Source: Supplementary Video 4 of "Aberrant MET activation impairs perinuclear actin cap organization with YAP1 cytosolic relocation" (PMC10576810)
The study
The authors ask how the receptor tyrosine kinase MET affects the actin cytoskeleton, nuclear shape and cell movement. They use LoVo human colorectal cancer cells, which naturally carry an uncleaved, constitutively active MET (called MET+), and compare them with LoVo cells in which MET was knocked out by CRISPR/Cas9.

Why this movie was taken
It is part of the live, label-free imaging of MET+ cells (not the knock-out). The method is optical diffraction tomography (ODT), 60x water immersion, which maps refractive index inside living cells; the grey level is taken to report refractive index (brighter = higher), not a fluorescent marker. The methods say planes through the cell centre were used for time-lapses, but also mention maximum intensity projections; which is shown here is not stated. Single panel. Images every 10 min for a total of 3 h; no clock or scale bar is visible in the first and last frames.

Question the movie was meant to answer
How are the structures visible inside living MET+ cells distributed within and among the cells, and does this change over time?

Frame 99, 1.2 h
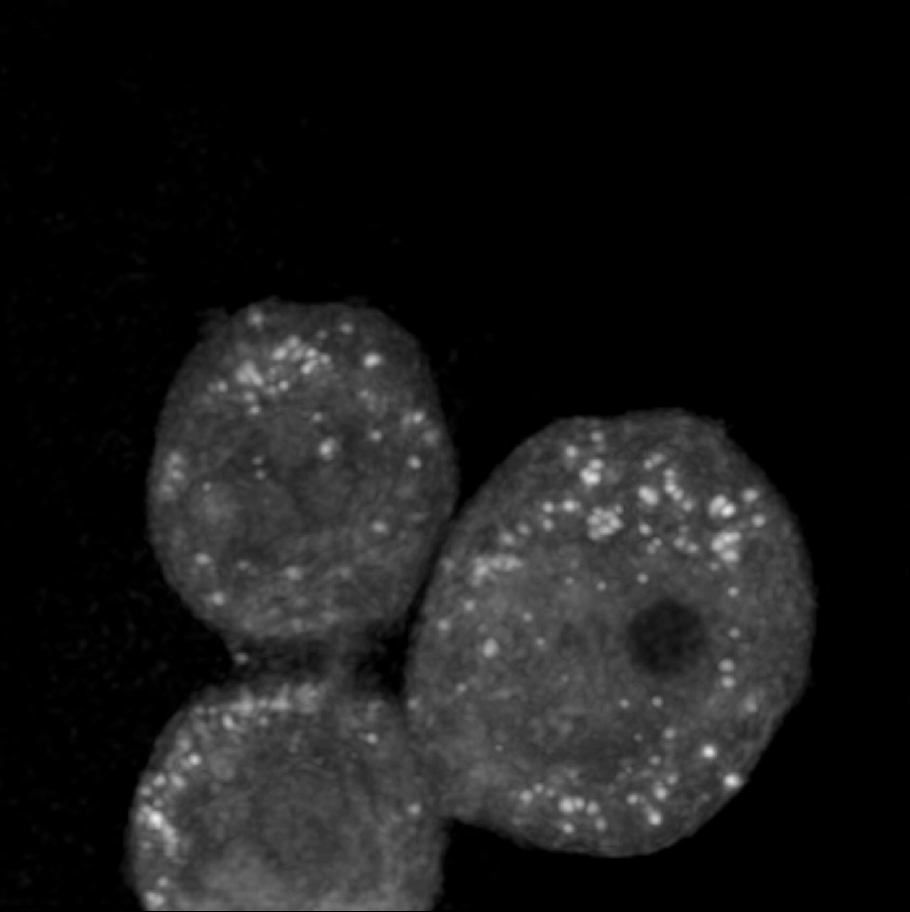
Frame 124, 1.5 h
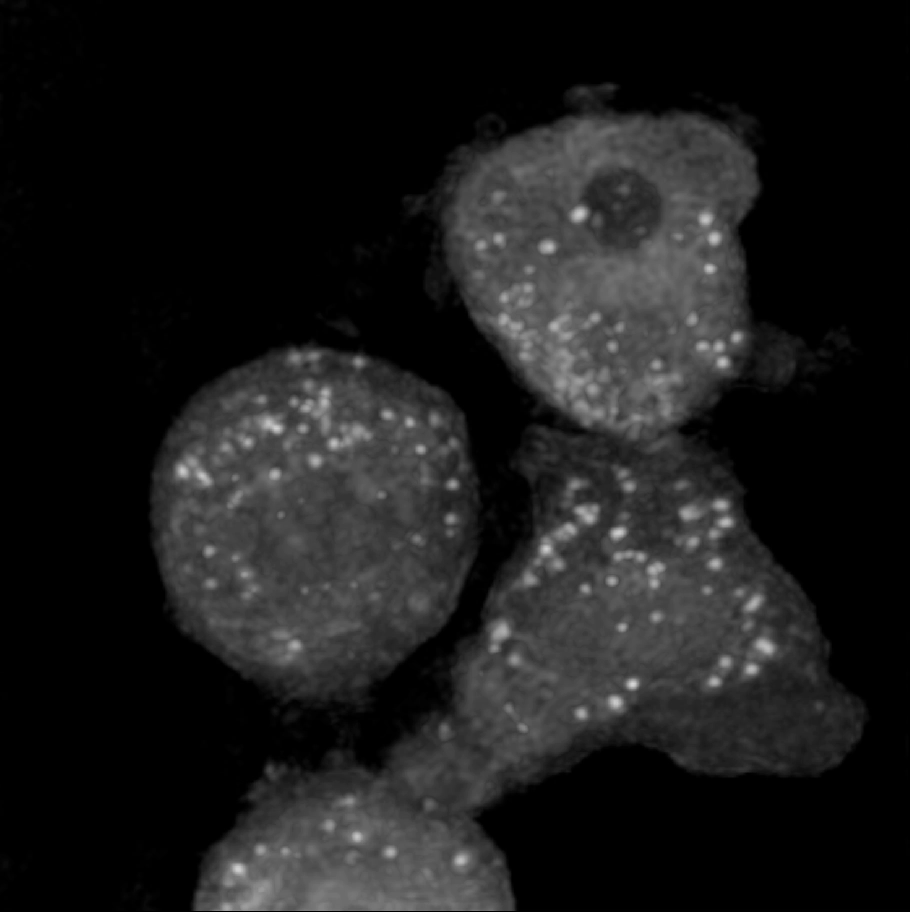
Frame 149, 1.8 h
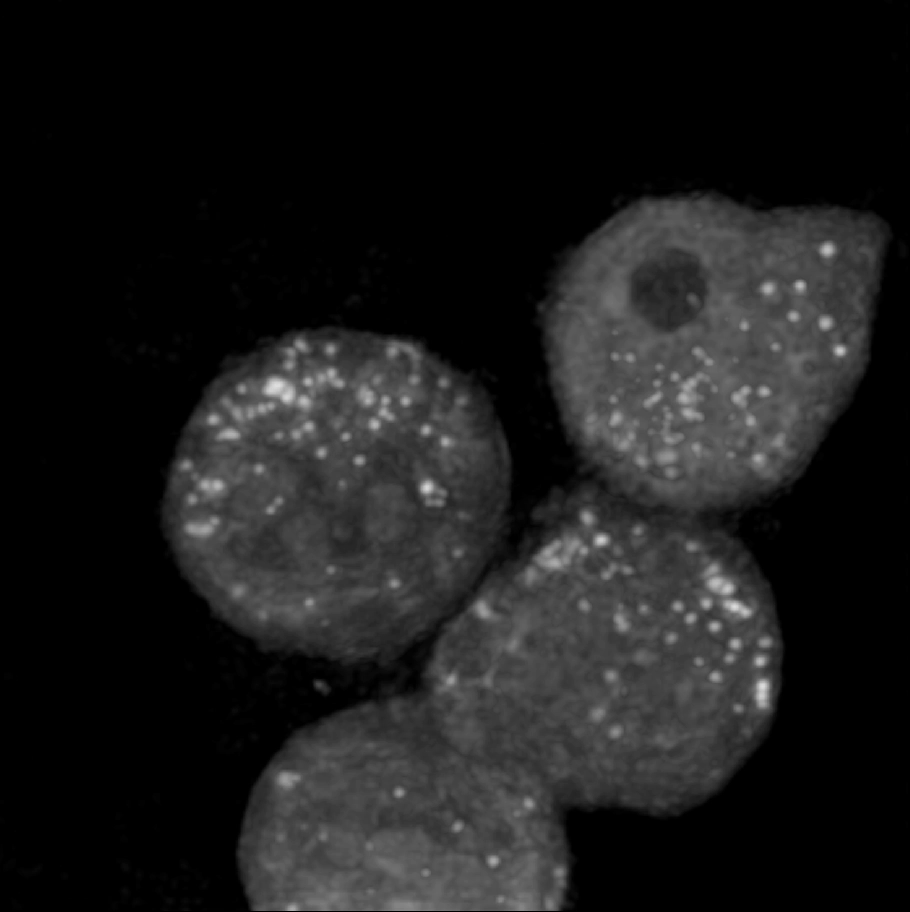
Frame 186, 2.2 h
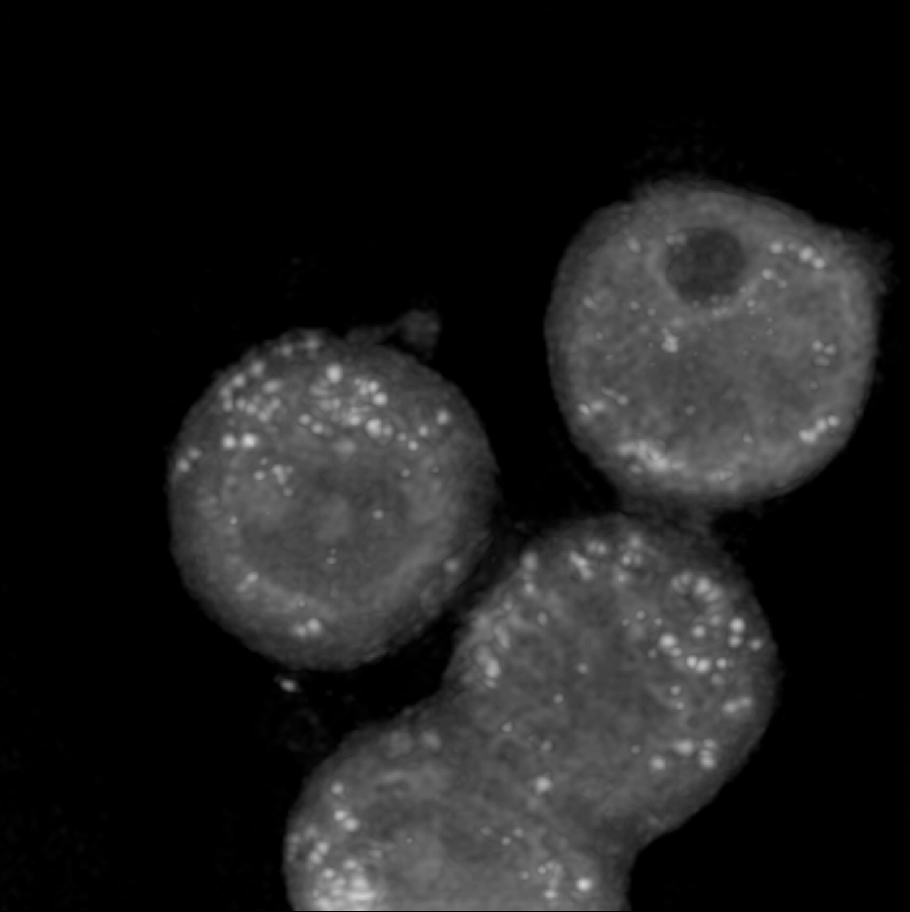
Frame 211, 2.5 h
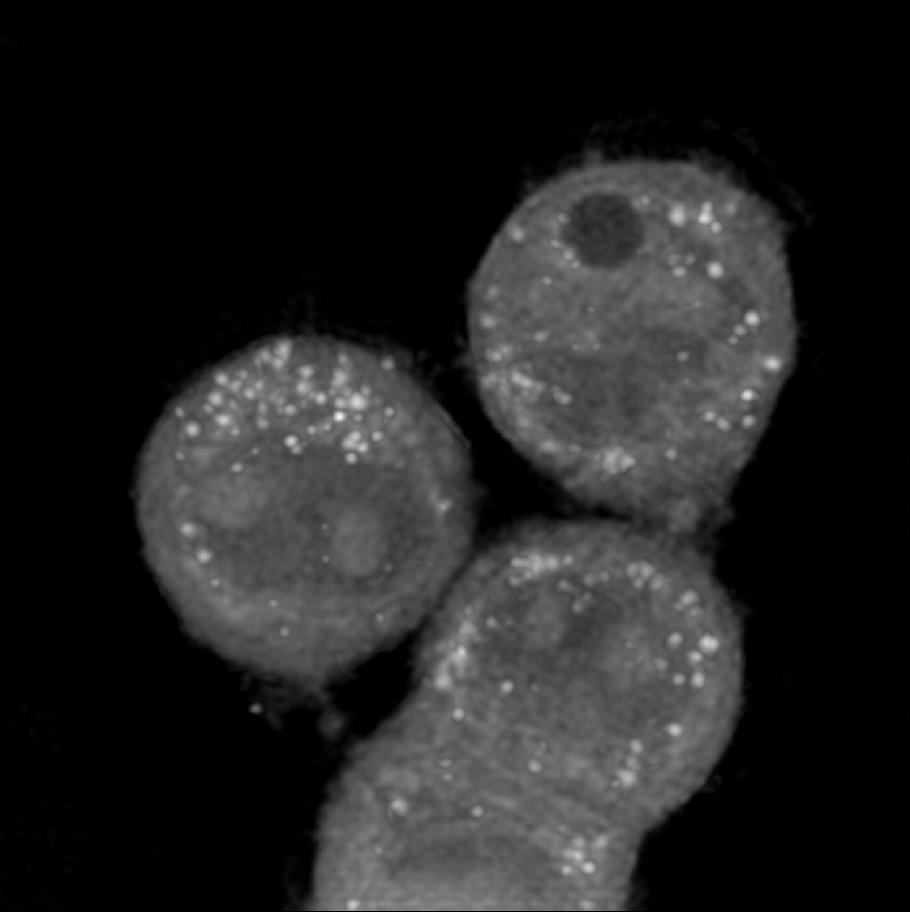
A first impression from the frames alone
Fine granules crowd the fresh cleavage face, then leave it, form a textured clump and thin out. Seen: at 1.5 to 1.7 h many small, dim granules pack the side facing the probable sister, while fewer, larger granules sit elsewhere. At 1.8 h the small ones spread inward. At 2.0 to 2.1 h an irregular bright clump with few separate granules appears, near the vacuole by 2.1 h. By 2.2 h much less remains. The sister's visible granules look larger and more separate. Known: recycling and secretory membranes gather near the cleavage site in late cytokinesis and return toward the centrosome or Golgi afterwards. Inference: two granule classes may behave differently, and the fine class could be membrane traffic or Golgi reassembly seen without label. Consumption, fusion or movement in depth could explain the thinning.

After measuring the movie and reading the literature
Granules gather at the new cell-division face
In one dividing cancer cell, bright granules in both new daughters were crowded on the side facing the sister and evened out within about 40 to 60 minutes; a separate "fine" granule type and its lasting disappearance are not supported, and two divisions in another movie showed no such crowding.

Evidence against comes first. Two MET-knockout divisions in Video 5 show no crowding: 0 of 4 daughters. Interphase cells in this movie are also polarised, and one daughter of the earlier division points 53-79 degrees away from its sister. The movie offers no marker, volume or inhibitor, so identity, depth and mechanism are untested.

When a cell divides, organelles must be shared out, and many sit for a while between the two sets of chromosomes. The finding says that in one daughter, the one inheriting the dark round body, fine granules pack the new face, move inward, form a clump and mostly vanish.

The crowding is real for this division. At 1.5 and 1.7 h, 57% of detected granules lie in the third nearest the sister, against 33% expected; from 2.1 h the excess is not significant. It weakens but remains after removing the dark body and the adjoining bright band (p=0.005). The granule centroids of the two daughters point at each other within 16 degrees, and the mother was unpolarised ten minutes before. Inward spread and clumps are visible, in only six independent images.

Three parts fail. The sister behaves alike: 56-60% of its granules face the plane until 2.1 h. Face granules are not measurably smaller or dimmer, only closer together, and elongated at one time point; crowding could still hide a finer class. The loss does not last: spots above threshold go from 29 to 13 and back to 30 by 2.7 h, and a cortical patch persists to 2.5 h. Granule-masked sharpness dips and returns too, favouring depth or overlap over consumption. Not everything agrees: vacuole-edge width does not follow the dip, the neighbouring cell dips less, the sister's count falls without a seen recovery, and this cell is low again at 3.0 h.

My explanation is ordinary: granules, probably endolysosomes or lipid droplets, are left on the cleavage side of the chromatin and rearranged as the nucleus re-forms. The granule-free outer lobe shows that exclusion by chromatin is not enough. A Golgi-like clump, or chance polarity, remains possible. No link to MET can be drawn.

The paper uses this movie only for actin-patch inheritance; the passages, Figs 2 and 3 and Supp. Fig. 3 that I looked at say nothing of granules. Endolysosomes at the anaphase midzone and near the bridge are published (PMC8781846), as are Rab11 endosomes moving to the bridge (PMC8933627). What is left is a label-free time course in one division.

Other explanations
1. Ordinary cell polarity that happens to point at the sister (about 0.15). For: the interphase neighbour and d2 are as strongly polarised in other directions. Against: both daughters of this division point at each other within 16 deg and the mother was unpolarised.

2. Rab11 recycling or secretory membrane without label (about 0.1). For: place and timing; network-like texture at 1.7-2.0 h. Against: spots are as wide and bright as others, the sister's large granules behave the same. Untested: no marker.

3. Golgi or pericentrosomal clustering explains the clump (about 0.15; can coexist with the best explanation). For: irregular patch near the nucleus and vacuole at 2.1 h. Against: more than one patch, the cortical one persists, 10 min sampling prevents tracking. Untested.

4. Fusion or consumption (under 0.05). Against: counts return by 2.5-2.7 h.

5. Projection or plane selection makes the thinning (likely contributor), or the bias (about 0.05). For: granules appear over the vacuole at 2.8 h and planes were selected for the animation. Against for the bias: sisters point in opposite directions in one image.

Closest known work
Nearest, PMC8781846 (opened): in HeLa, nanoparticle-loaded endolysosomes lie mainly midway between the spindle poles in anaphase, near the bridge apex in cytokinesis, and are also described as dispersed in the daughters after furrow ingression; it cites LAMP1 lysosomes near the midzone. Same: gathering toward the division plane. Differs: labelled and mostly still images. Left as new: a per-cell, label-free time course of the bias and its decay in one division, with unidentified granules.

PMC8933627 (opened): centrosomes with Rab11 endosomes move to the cytokinetic bridge before abscission in HeLa and zebrafish. Same: place and timing. Differs: molecular label.

PMC6922317 (opened): holotomography of lipid droplets, late endosomes and whole-cell mass through division. Same method; passages read do not report granule position after cytokinesis.

Not opened, abstracts from search only: PMC4538849, PMC3310825, PMC8909281.

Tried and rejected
Low-threshold LoG counted rim and texture as granules; replaced by DoG with an eroded mask. Segmentation failed in a check for d2 at 80, sis at 230 and 260, vac at 242; not used. With d2 at 80 re-seeded, face fraction is 0.37, not enriched. Scale-maximum sizes were inconsistent, so Gaussian fits were used. Vacuole-edge width was inconclusive. The interphase neighbour was first taken as an unbiased control; the direction test shows it is polarised away from the sister, so it controls direction, not polarity. The KO part of the direction test was cut off in the output, so only a check is used. Livecyte, LifeAct and spheroid movies were not opened. The ten searches found no label-free report of this sequence, which does not prove novelty.

